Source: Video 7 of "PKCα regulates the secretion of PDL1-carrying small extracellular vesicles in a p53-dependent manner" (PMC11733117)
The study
The authors use live fluorescence imaging and biochemistry in human non-small cell lung cancer cell lines to study how small extracellular vesicles carrying PD-L1 are released, and test the part played by intracellular calcium and protein kinase C.

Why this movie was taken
It is one of three calcium recordings of ATP stimulation: untreated cells, cells pretreated with EGTA, and cells pretreated with BAPTA-AM. The supplement lists this one as the EGTA condition. H1299 cells express the calcium indicator GCaMP6s (shown in grey, brighter when calcium rises). EGTA (2 mM) binds calcium outside the cells. ATP (100 µM Mg-ATP, a P2Y receptor agonist) is applied by superfusion at room temperature; the moment it is added is not marked in the first or last frame and is not given for this movie. Single panel, widefield live-cell imaging. The printed clock, read as min:s, runs from 00:00 to 10:00 over 121 frames, about 5 s apart (played at 50× speed). No scale bar is visible in those two frames.

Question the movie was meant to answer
Does GCaMP6s brightness change in EGTA-pretreated cells during ATP stimulation, and if so when and in which cells?

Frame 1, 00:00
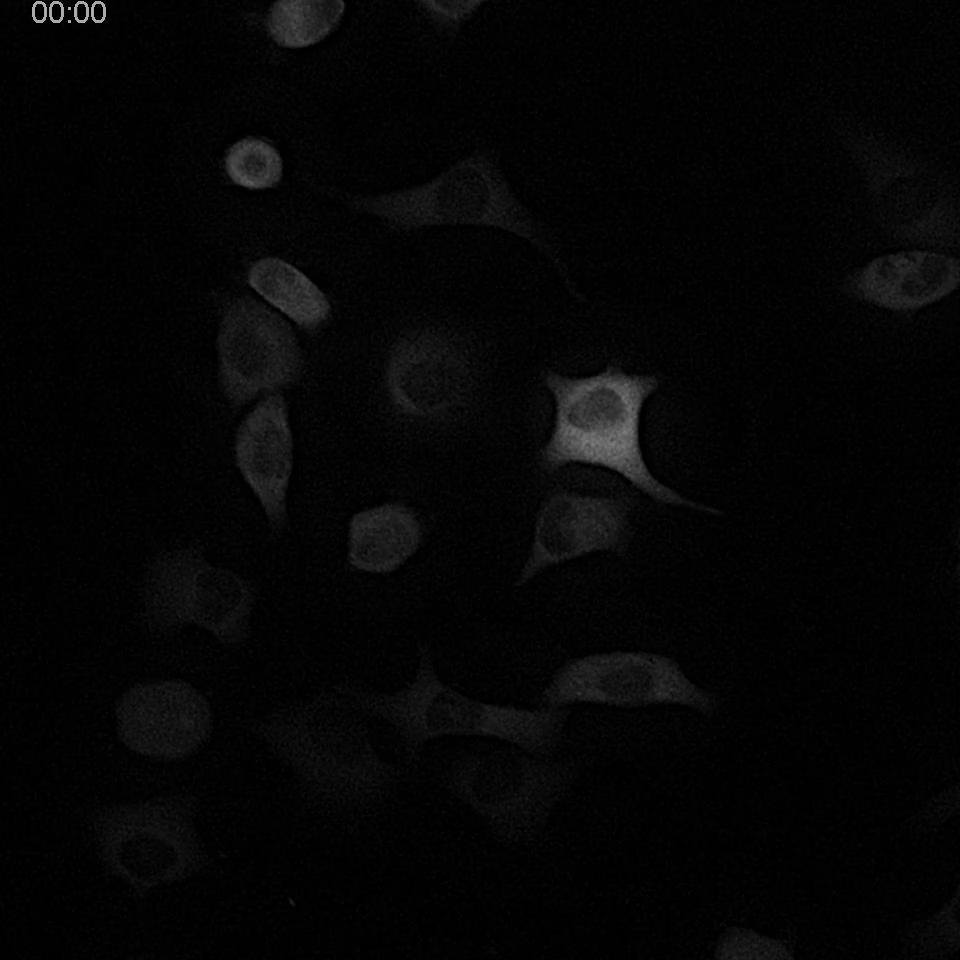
These H1299 lung cancer cells appear to be at rest, with low cytosolic calcium: GCaMP6s is dim in nearly all of them, and no cell shows a local hot spot or a wave front. The sensor fills the cytoplasm and is weaker over most nuclei, as expected for a mainly cytosolic protein, so it will report the calcium that cytosolic targets such as conventional protein kinase C would meet.

In other cells, pumps hold cytosolic calcium near 100 nM, far below the levels outside and in the endoplasmic reticulum (ER). ATP binding to Gq-coupled P2Y receptors activates phospholipase C; the IP3 it makes opens ER calcium channels, and the emptied store then triggers calcium entry across the plasma membrane. EGTA stays outside and should remove that entry while sparing ER release, so a response here would point to internal stores, provided EGTA has not already drained them.

One spread, multipolar cell is much brighter than its neighbours. It may simply express more sensor, or have higher resting calcium; a single frame of a non-ratiometric sensor cannot separate these, so each cell must be judged against its own baseline. Several cells are rounded, others spindle-shaped; weakened calcium-dependent adhesion might contribute, but rounding before EGTA cannot be excluded.

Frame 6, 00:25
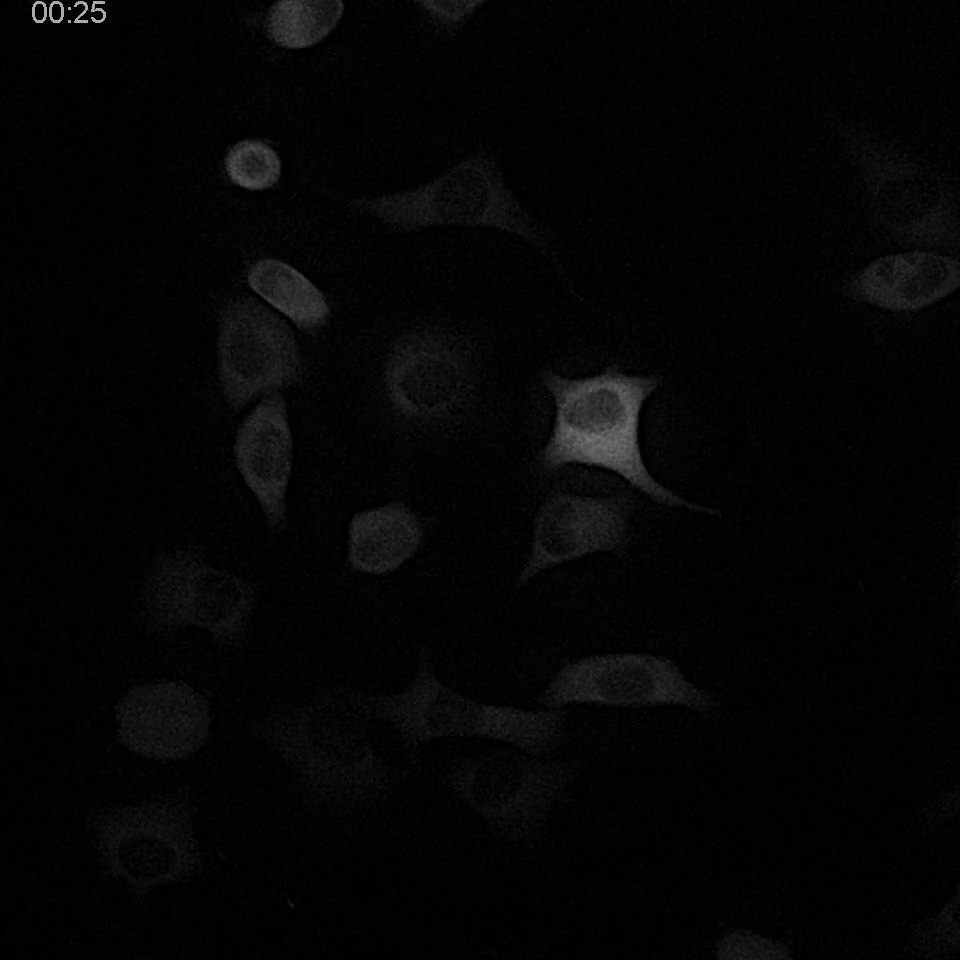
The cells stay at rest: over 25 s no cell's GCaMP6s signal rises above its own starting level, and no wave or local flash crosses any cytoplasm. Release from the ER through IP3-gated channels usually lifts cytosolic calcium within seconds, so sampling every 5 s should have caught a large response. This is probably baseline before ATP: in the untreated companion recording, cells stay quiet until 03:05 and then nearly all brighten within two frames. The addition time is not printed here, so a shared protocol is an inference.

The bright multipolar cell dims only with its neighbours. This argues against its having been caught at the peak of a brief calcium transient, and fits higher sensor expression or a lastingly raised resting level. Nearly all cells lose about 2-6% of their signal, too little to read as falling calcium, and bleaching could account for it. The cells keep their shapes, so EGTA is causing no visible detachment or further rounding in this interval.

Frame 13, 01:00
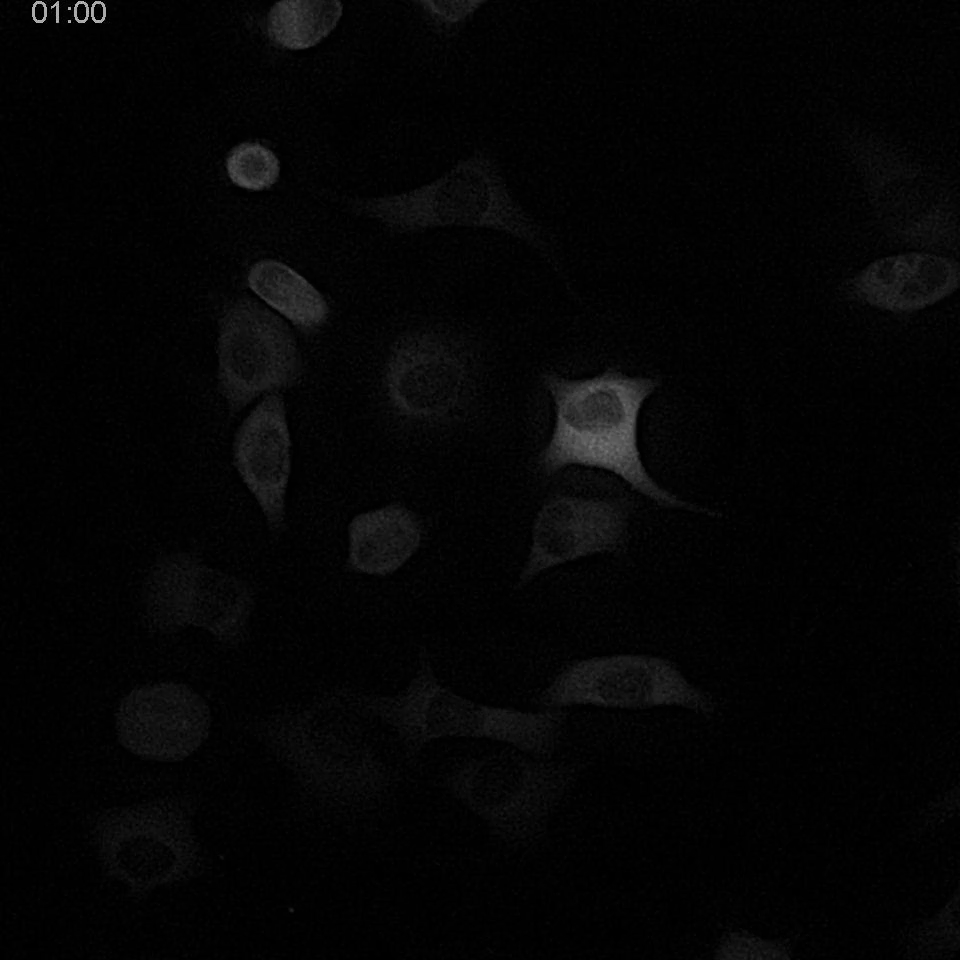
The cells remain at rest through the first minute: GCaMP6s rises clearly above baseline in none of them, and no transient appears and fades in between. The population therefore shows no obvious spontaneous calcium oscillations under EGTA, which gives a quiet baseline for judging any later ATP response. Small, brief releases near single channels could still escape 5 s widefield sampling.

Most cells, including the bright multipolar one, look very slightly dimmer than at 00:25. With outside calcium bound, a slow loss of resting calcium through the plasma membrane pumps is possible, but bleaching would look the same, and this single-wavelength sensor cannot separate them. The multipolar cell's sustained brightness over a full minute further weakens the idea of a passing transient, though not that of a lastingly raised resting level. Cell outlines and thin processes hold their positions, so adhesion is not visibly failing yet.

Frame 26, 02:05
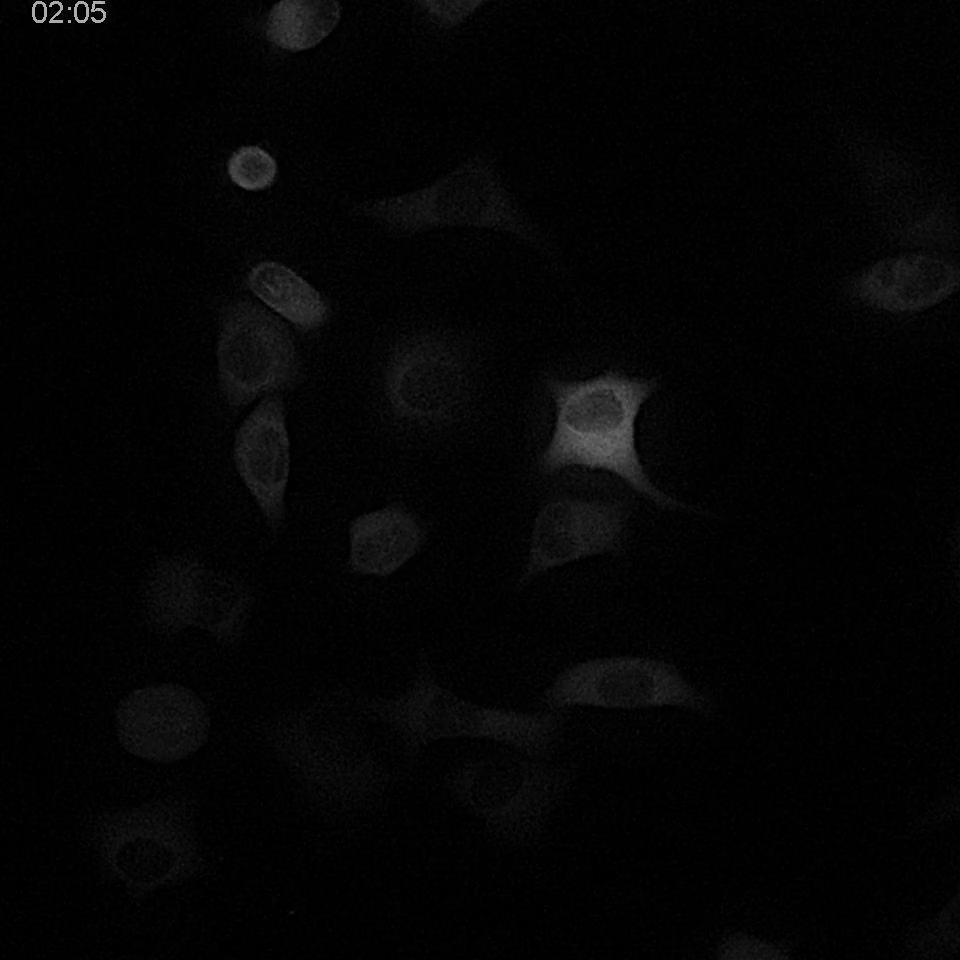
The cells stay at rest into the third minute: GCaMP6s rises in none of them, and no calcium wave crosses any cytoplasm. Because untreated cells in the companion recording are also silent at this clock time, this is more likely continued baseline than a failure to respond to ATP.

The slow dimming continues in nearly all cells, including the bright multipolar one, without a sudden step; a typical cell has now lost about 14% of its starting signal. Untreated cells lose about 7% over the same time, so part of the fall needs no EGTA and is probably bleaching. GCaMP6s binds calcium with a dissociation constant near 150 nM, so a fall from a normal resting level could supply the rest, but one recording per condition cannot show this. That affinity also leaves the dim cells room to brighten, so sensor saturation is an unlikely reason for their silence.

Most cell bodies keep their shapes. The small round cell looks about 10% narrower than at the start, which may be real shrinkage or a slice through a different level of a rounded cell. The fainter thin processes need not mean retraction, because they dim along with the cells.

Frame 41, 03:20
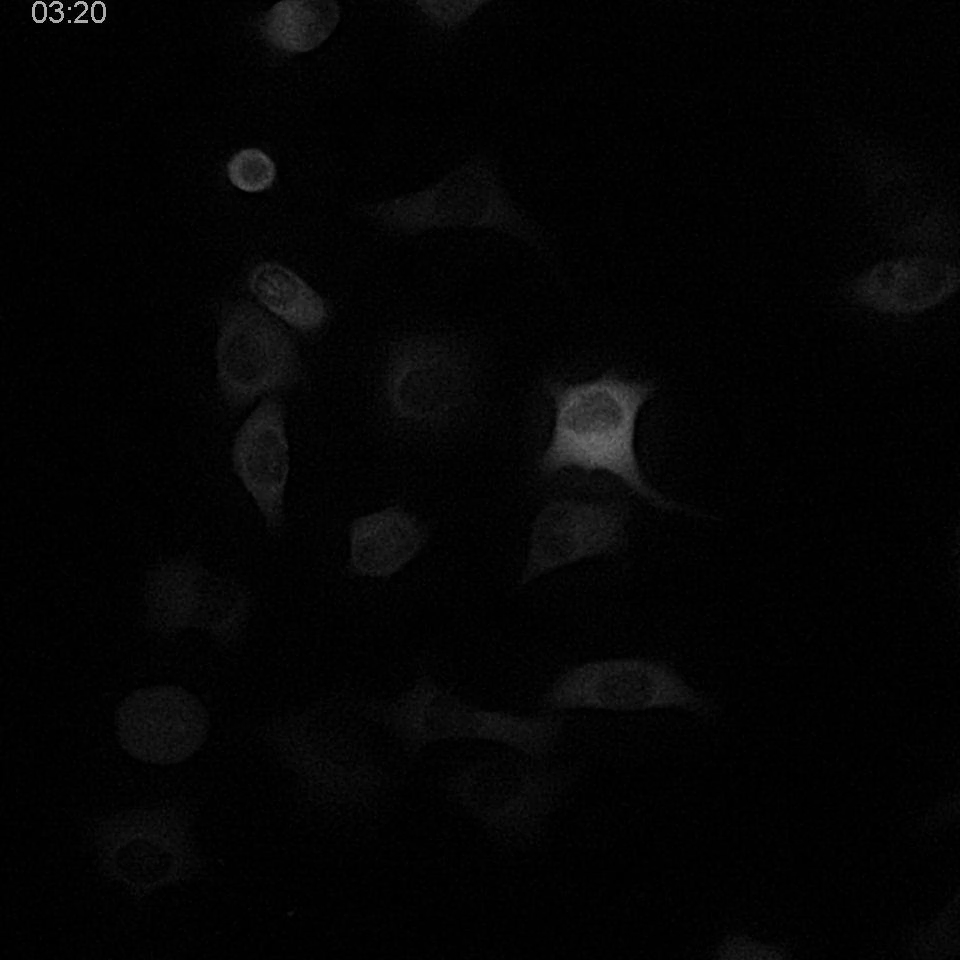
The cells probably meet ATP in this interval and give no calcium response: GCaMP6s rises clearly in none of them, and no transient comes and goes. At 03:00 a faint haze steps up across the whole field, cell-free areas included, so it is not calcium in cells. A similar step falls at 03:00 in the untreated recording, where cells brighten from 03:05 and most reach several-fold to over tenfold by 03:10. The step therefore probably marks the start of ATP superfusion, although nothing printed here confirms it. Twenty seconds later these EGTA-treated cells remain at baseline, so neither ER release nor calcium entry is large enough to register.

The dimming has nearly levelled off, and the bright multipolar cell barely changes. A rapid loss of resting calcium under EGTA is therefore unlikely. Store content cannot be read from this cytosolic sensor: an ER that leaks slowly while pumps clear the calcium would look just as quiet.

The cells also appear intact. They keep their sensor, with no abrupt loss of signal that would suggest membrane rupture, and the multipolar cell's nucleus stays dimmer than its cytoplasm. The silence is thus not explained by visible cell lysis, and adhesion still holds, with only minor shifts at cell edges.

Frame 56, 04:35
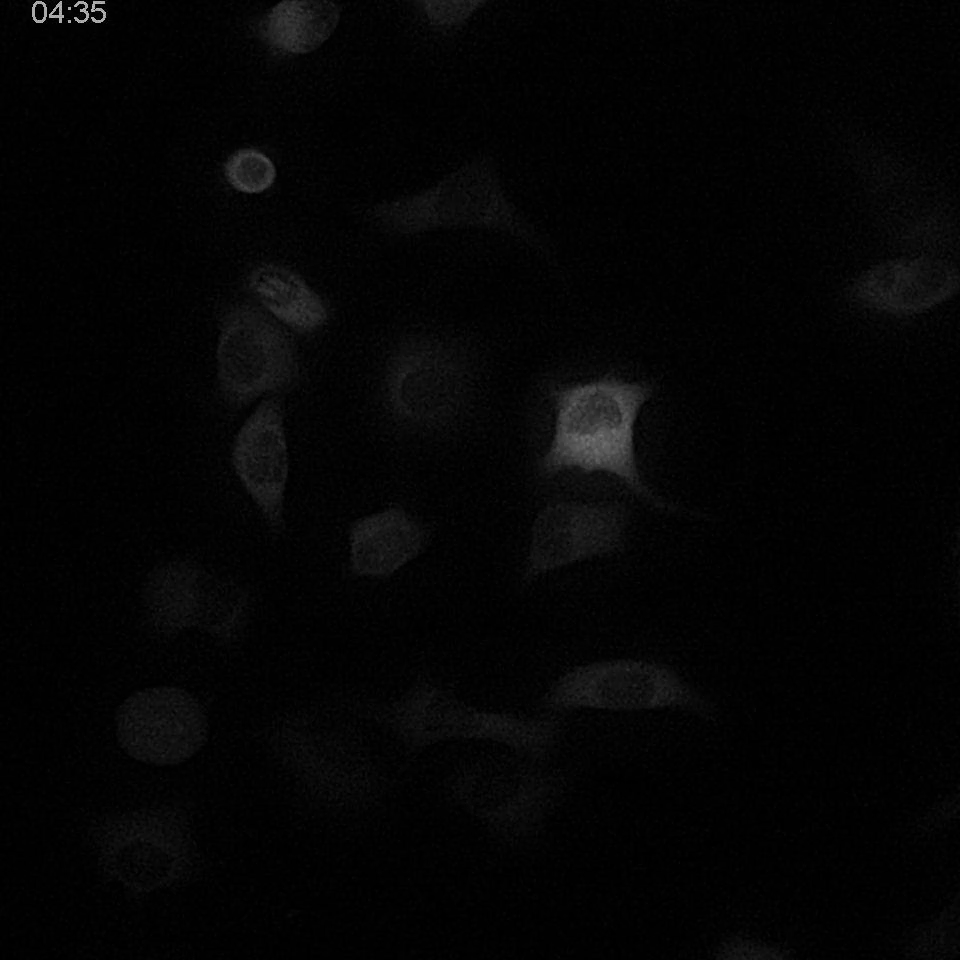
The cells still hold cytosolic calcium at rest nearly halfway through the recording: GCaMP6s rises above baseline in none of them, and no brief transient or wave appears during these 75 s. If ATP arrived at 03:00, as the companion recordings suggest, about a minute and a half of agonist has produced no visible rise, whereas most untreated cells remain far above baseline at this clock time. Under the cell-permeant chelator BAPTA-AM a few cells do rise slowly from about 03:35, so even that modest, late kind of response is missing here.

Conventional protein kinase C needs both calcium and diacylglycerol to be fully recruited to membranes, so the calcium half of that signal is not visibly being supplied, although the sensor says nothing about diacylglycerol or kinase activity itself.

Overall brightness is now almost flat, and the bright multipolar cell stays far above its neighbours. Its thin process looks fainter, but cell edges soften across the whole field, so focus can explain this and retraction is not established. The small elongated cell shows slightly clearer dark patches that exclude the sensor, either organelles or vacuoles or a different optical level. None of this indicates calcium release or failing adhesion.

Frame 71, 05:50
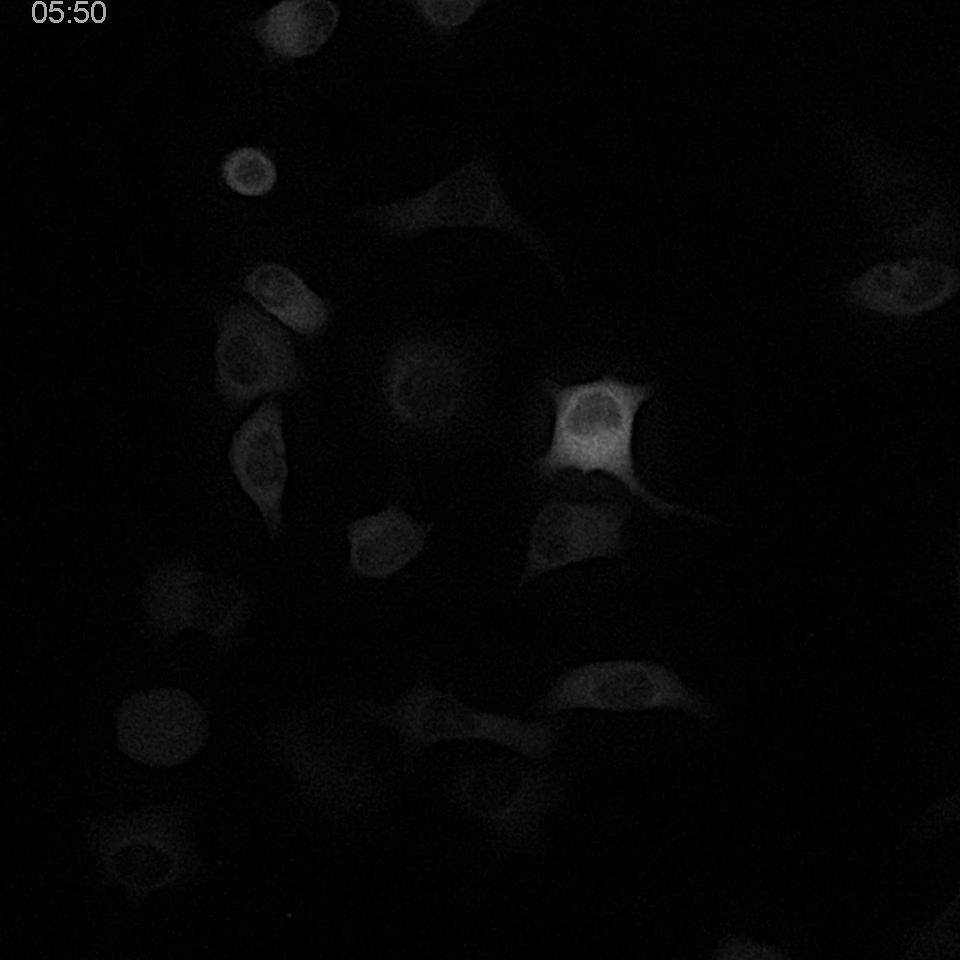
The cells still keep cytosolic calcium at rest: over these 75 s no cell gives a GCaMP6s rise of its own, and no flash or wave appears and fades. No response that could be assigned to the ER stores has therefore emerged under EGTA, almost three minutes after the probable arrival of ATP.

What does change, between about 04:50 and 05:10, is the whole field together. Nuclear rims and cell edges sharpen, most cell bodies brighten by about 5%, the background flickers and the field shifts slightly. A calcium rise would not sharpen outlines or move the field, so this is a refocus rather than calcium release; most of the gain simply persists afterwards.

The bright multipolar cell's thin process is distinct again, in its earlier place, so its fading was not retraction; the cell has stayed spread and anchored. The small round cell regains nearly its starting width, so its earlier narrowing was mostly a matter of focus rather than shrinkage. In the small elongated cell, the dark patches give way to a clearer nuclear outline, making focus a likelier explanation than moving organelles or vacuoles.

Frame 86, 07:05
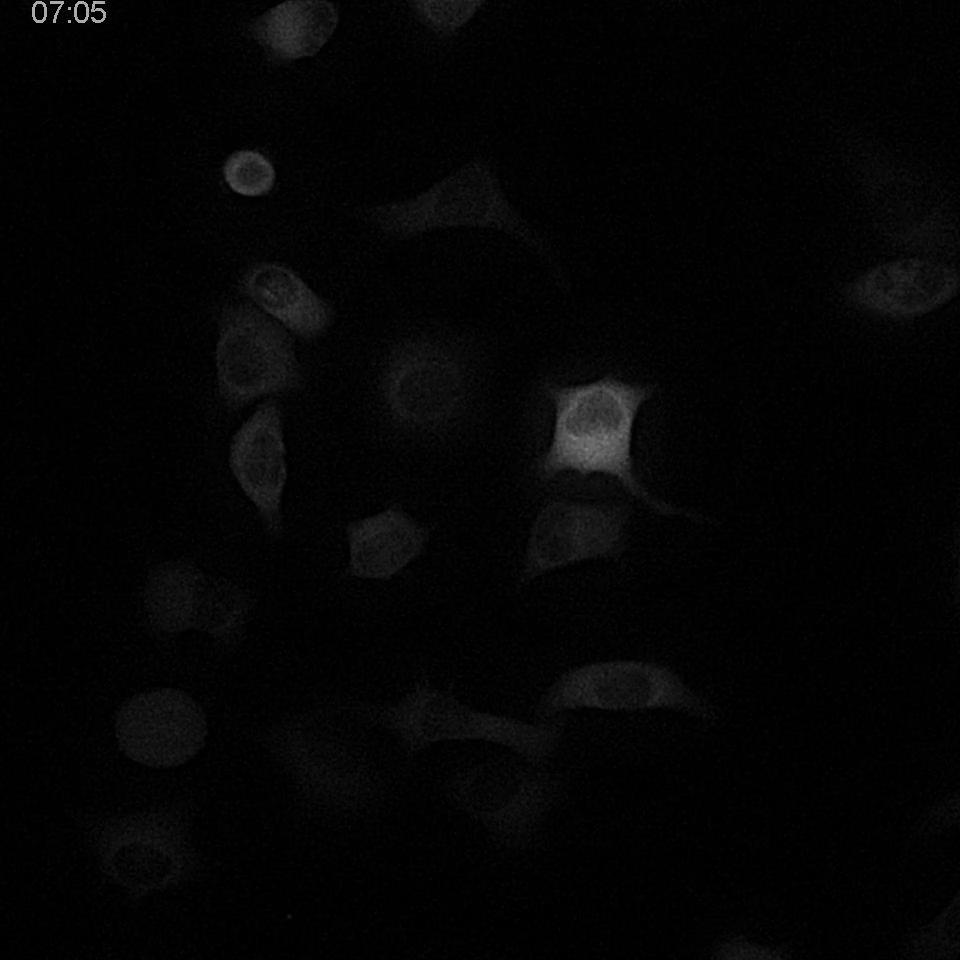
The cells keep cytosolic calcium at rest past seven minutes: GCaMP6s gives no transient in any of them, and no flash or wave comes and goes during these 75 s. The dim cells and the bright multipolar one are equally silent, so the lack of response is not confined to cells with little sensor.

In the untreated companion, nearly all cells respond, so P2Y coupling or sensor performance in this line is not generally weak. The silence here more likely reflects EGTA, either because it has removed calcium entry or because it has also drained the ER stores. No cell in this field has itself brightened to prove that it could respond.

Brightness no longer changes in step. Most cells dim very slightly or stay level, while the multipolar cell's body gains a few percent as its outline narrows a little. That slow gain has none of the speed of a calcium transient and probably comes from sensor gathering in a thicker body. Nuclear outlines in a few cells sharpen or blur without whole-cell brightening. The multipolar cell keeps its corners and process, so adhesion continues to hold.

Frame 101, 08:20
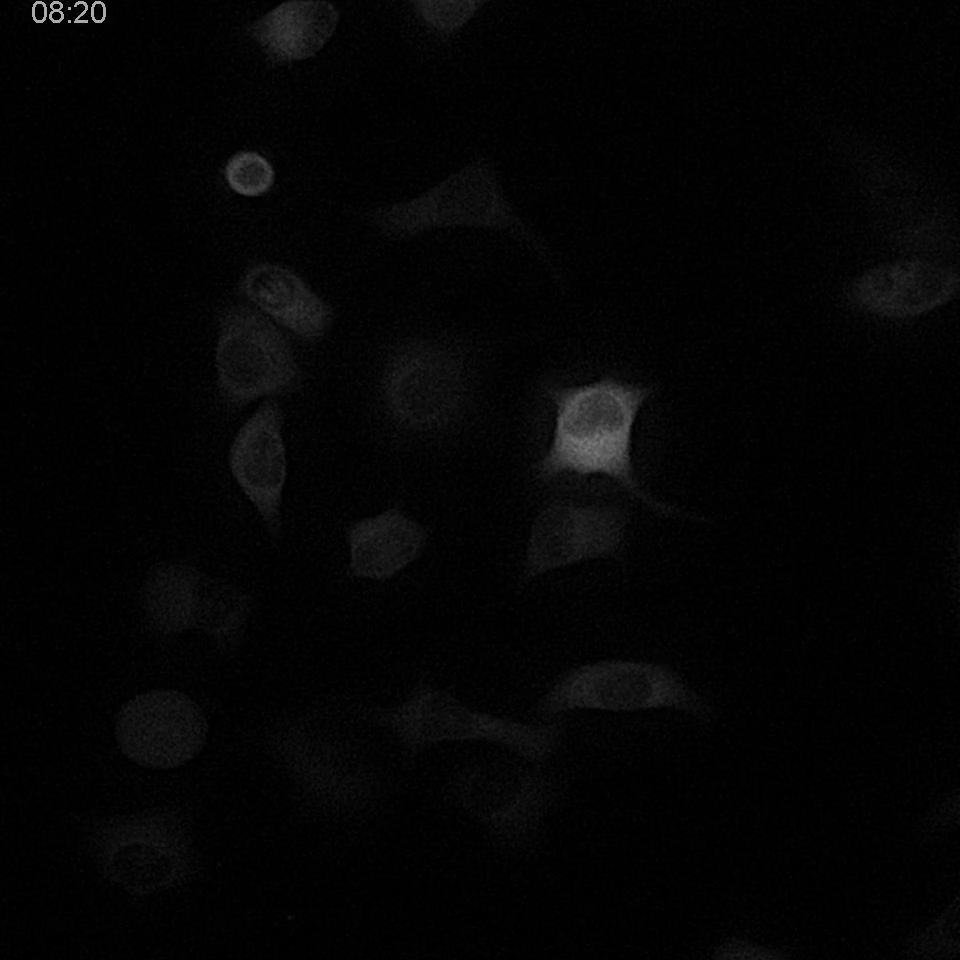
The cells keep cytosolic calcium at rest past eight minutes: no cell shows a GCaMP6s transient, and no flash or wave appears during these 75 s. The silence now also covers slower behaviour. Cells under steady agonist can respond late or oscillate over tens of seconds to minutes, and neither pattern has emerged about five minutes after the probable arrival of ATP, so a merely delayed or scattered response is becoming less likely.

The small round cell keeps the dark centre and brighter rim it has had from the start and looks slightly narrower again. Its width has already recovered once with focus, so this probably reflects the level at which a rounded cell is being viewed, not calcium entering at the membrane or lasting shrinkage.

The multipolar cell does not dim; its body brightens a little more while its outline narrows, with no step. Mild contraction that thickens the cell would do both, and a slow calcium rise in this one cell cannot be fully excluded. It keeps its corners and process, so adhesion holds.

